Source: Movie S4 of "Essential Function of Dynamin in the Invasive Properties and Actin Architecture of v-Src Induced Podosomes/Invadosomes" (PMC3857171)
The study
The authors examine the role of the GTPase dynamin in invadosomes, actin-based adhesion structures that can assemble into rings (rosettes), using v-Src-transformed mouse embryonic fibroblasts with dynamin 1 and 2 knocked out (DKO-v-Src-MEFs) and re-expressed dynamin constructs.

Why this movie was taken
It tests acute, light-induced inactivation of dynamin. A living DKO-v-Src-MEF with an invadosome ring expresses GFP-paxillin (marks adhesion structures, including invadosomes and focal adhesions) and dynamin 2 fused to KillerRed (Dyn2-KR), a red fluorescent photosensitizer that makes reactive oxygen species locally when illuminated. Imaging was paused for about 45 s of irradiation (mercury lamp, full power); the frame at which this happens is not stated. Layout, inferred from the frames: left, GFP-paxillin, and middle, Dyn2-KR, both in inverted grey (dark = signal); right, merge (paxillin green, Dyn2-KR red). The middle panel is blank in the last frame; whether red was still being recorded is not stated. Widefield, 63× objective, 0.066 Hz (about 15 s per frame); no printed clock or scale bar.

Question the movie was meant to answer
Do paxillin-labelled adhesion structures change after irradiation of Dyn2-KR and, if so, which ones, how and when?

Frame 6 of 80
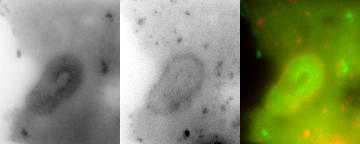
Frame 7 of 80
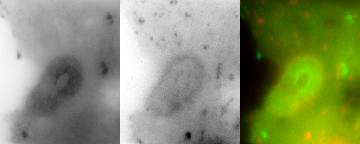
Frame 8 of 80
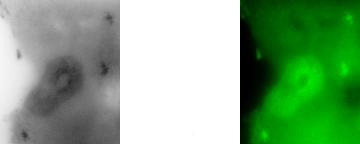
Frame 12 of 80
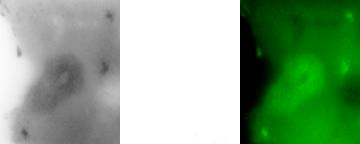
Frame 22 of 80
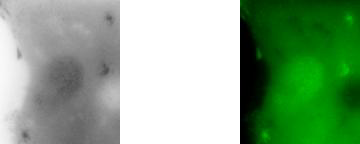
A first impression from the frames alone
The ring becomes a filled, grainy disc before it disappears, which simple failure of outer renewal does not predict. Seen: after the Dyn2-KR bleaching at frame 8, the paxillin-poor centre narrows (frames 8-16) and is replaced by grainy signal (frames 19-25), while the upper band still stands above the cytoplasm. The patch fades only afterwards. Established: rosettes are described as assembling units outside and losing older ones inside. Inference: if only outer assembly stopped, the centre should widen and the band thin from within. Filling suggests that inner clearance or the spacing of units fails as well, or that units scatter inward. Dynamin might therefore help keep the centre clear, not only add units. Collapse of the ring or out-of-focus paxillin above it could look similar.

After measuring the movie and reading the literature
Ring loses contrast, becoming a disc before vanishing
In the one cell filmed, the paxillin ring flattened into a faint filled disc before vanishing after dynamin 2 was damaged by light, mostly because the band dimmed by about a third, and its pale centre was already shrinking before the light pulse.

The tests that would settle the mechanism (TIRF with actin, more irradiated cells, spontaneous rosette loss) cannot be run here. Everything below is one rosette in one cell, 1 of 1.

Seen: the ring does pass through a filled-disc stage. After Dyn2-KR disappears between frames 7 and 8, the pale centre shrinks and is gone by frames 18-20, while the upper patch still stands above the cytoplasm. Its right and top edges do not move, although the lower lobe retreats. The disc fades only after about frame 28. Focal adhesions keep nearly the same amplitude, against gross defocus or bleaching.

Two measurements change the meaning. First, narrowing was already under way: an open hook closes into a ring over frames 1-8, and lumen area falls from 98 to 79 pixels before irradiation. It speeds up from frame 13. The lumen/band ratio shows this early trend only from frame 3. Second, the centre looks filled chiefly because the band dims, from 53-60 to 36 grey units, while the centre, 28-43 in early frames, ends at 33-35. Band and centre do not fade together, so the pattern truly flattens. A late central rise of 4-7 units appears in 5 of 5 fixed masks, but only marginally with a tracked mask, and a brightness step at frame 12 falls in the window. The grain is weaker than the original texture; units cannot be resolved.

Of three controls with a hollow, S7 (endogenous dynamin, irradiated) slowly fills from 104 to 0 pixels and gets brighter without disappearing; S6 keeps its hole; unirradiated S9 blurs, narrows and reopens, with a focus confounder. Filling thus occurs without dynamin loss (1 clear of 3); filling followed by loss occurs in 0 of 3.

The source paper reports rapid disorganization and, in the passages read, does not discuss the centre, yet Fig 5A prints the filled patch at 5:30 and 7:00. Its actin example, another cell, breaks into arcs with no visible central actin. For the reader's idea: dynamin and paxillin peak at the inner rim, and a fixed outer edge is not what outer arrest with continuing inner loss would give.

Best reading: local paxillin loss from the band on top of ongoing closure (about 60%). Failed inner clearance remains possible (about 10%). Cause and mechanism are untested. What is new beyond the source paper is only the measured order of events in this one rosette.

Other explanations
1. Failure of inner clearance after dynamin loss (the reader's idea): about 10%. For: dynamin and paxillin peak at the inner rim where disassembly occurs (paper text); right and top outer edges hold while the centre fills; central rise in 5 of 5 fixed masks. Against: narrowing began before irradiation; most of the ratio change is band loss; S7, with endogenous dynamin present, also fills: hole 104 px at frame 8, 39 at 34, 0 at 80. Needed test, actin units in the centre, cannot be run.
2. Spontaneous rosette closure coinciding with irradiation, as sole cause: about 15%. For: pre-irradiation lumen area trend; S7 fills as it compacts (area 1683 to 1410, core 56 to 82, band 101 to 114); unirradiated S9 narrows and reopens. Against: lumen loss accelerates after frame 13 (52 to 1 px in 5 frames against about 3 px per frame); S7 brightens and survives; S6 keeps its hole (76 px at frame 8, 80 at frame 80).
3. Focus, or out-of-focus/overlying cytoplasmic paxillin: about 12%. For: widefield; brightness step at frames 11-12; S9's apparent filling coincides with sharpness falling from 2.5 to 1.3. Against: focal adhesion amplitude nearly unchanged, though a local height change of the rosette cannot be excluded.
4. Inward collapse of the whole patch: about 3% for the upper ring; right and top edges do not move, left edge not measured. The lower lobe does retreat.

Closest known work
Nearest opened: PMC3857171 (source; opened): same cell, same ring loss, filled stage printed in Fig 5A. What is left as new is only the measured sequence in this one rosette: band dims to the level of the centre while right and top edges stay, after narrowing that predates irradiation. PMC5765046 (opened in passages): podosome rosettes in Src-transformed fibroblasts assemble, persist and disassemble, or undergo concave then cleaving fission driven by myosin II; same structure, actin markers, no dynamin perturbation, no centre filling in the passages read. PMC4382279 (opened in passages): alpha-II spectrin knockdown gives fragmented, smaller, unstable rings with unchanged thickness; different protein, no acute time course. PMC5773524, PMC5062568 (openings only, not opened): invadosome organization after scaffold depletion; actomyosin patterns in podosome clusters. The primary paxillin/rosette disassembly paper cited as ref 30 was not found and not read.

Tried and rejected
Tracked-minimum lumen: slides to the patch edge after frame 18; its marginal result (p=0.056) is reported but not used as main evidence. First focal adhesion centroid tracker unstable because of background; replaced by high-pass peak amplitude. Automatic hole measure works on S7 and S6 but mis-segments S9 after frame 18 by including neighbouring cytoplasm, so S9 is judged by eye plus a sharpness trace. Lumen area in a check rises again after frame 25 because the whole patch nears the threshold and its left side fades; not read as reopening. S5 (dotted cluster) and S8 (grey-scale jump at frame 5, dense patch) give no lumen to compare.

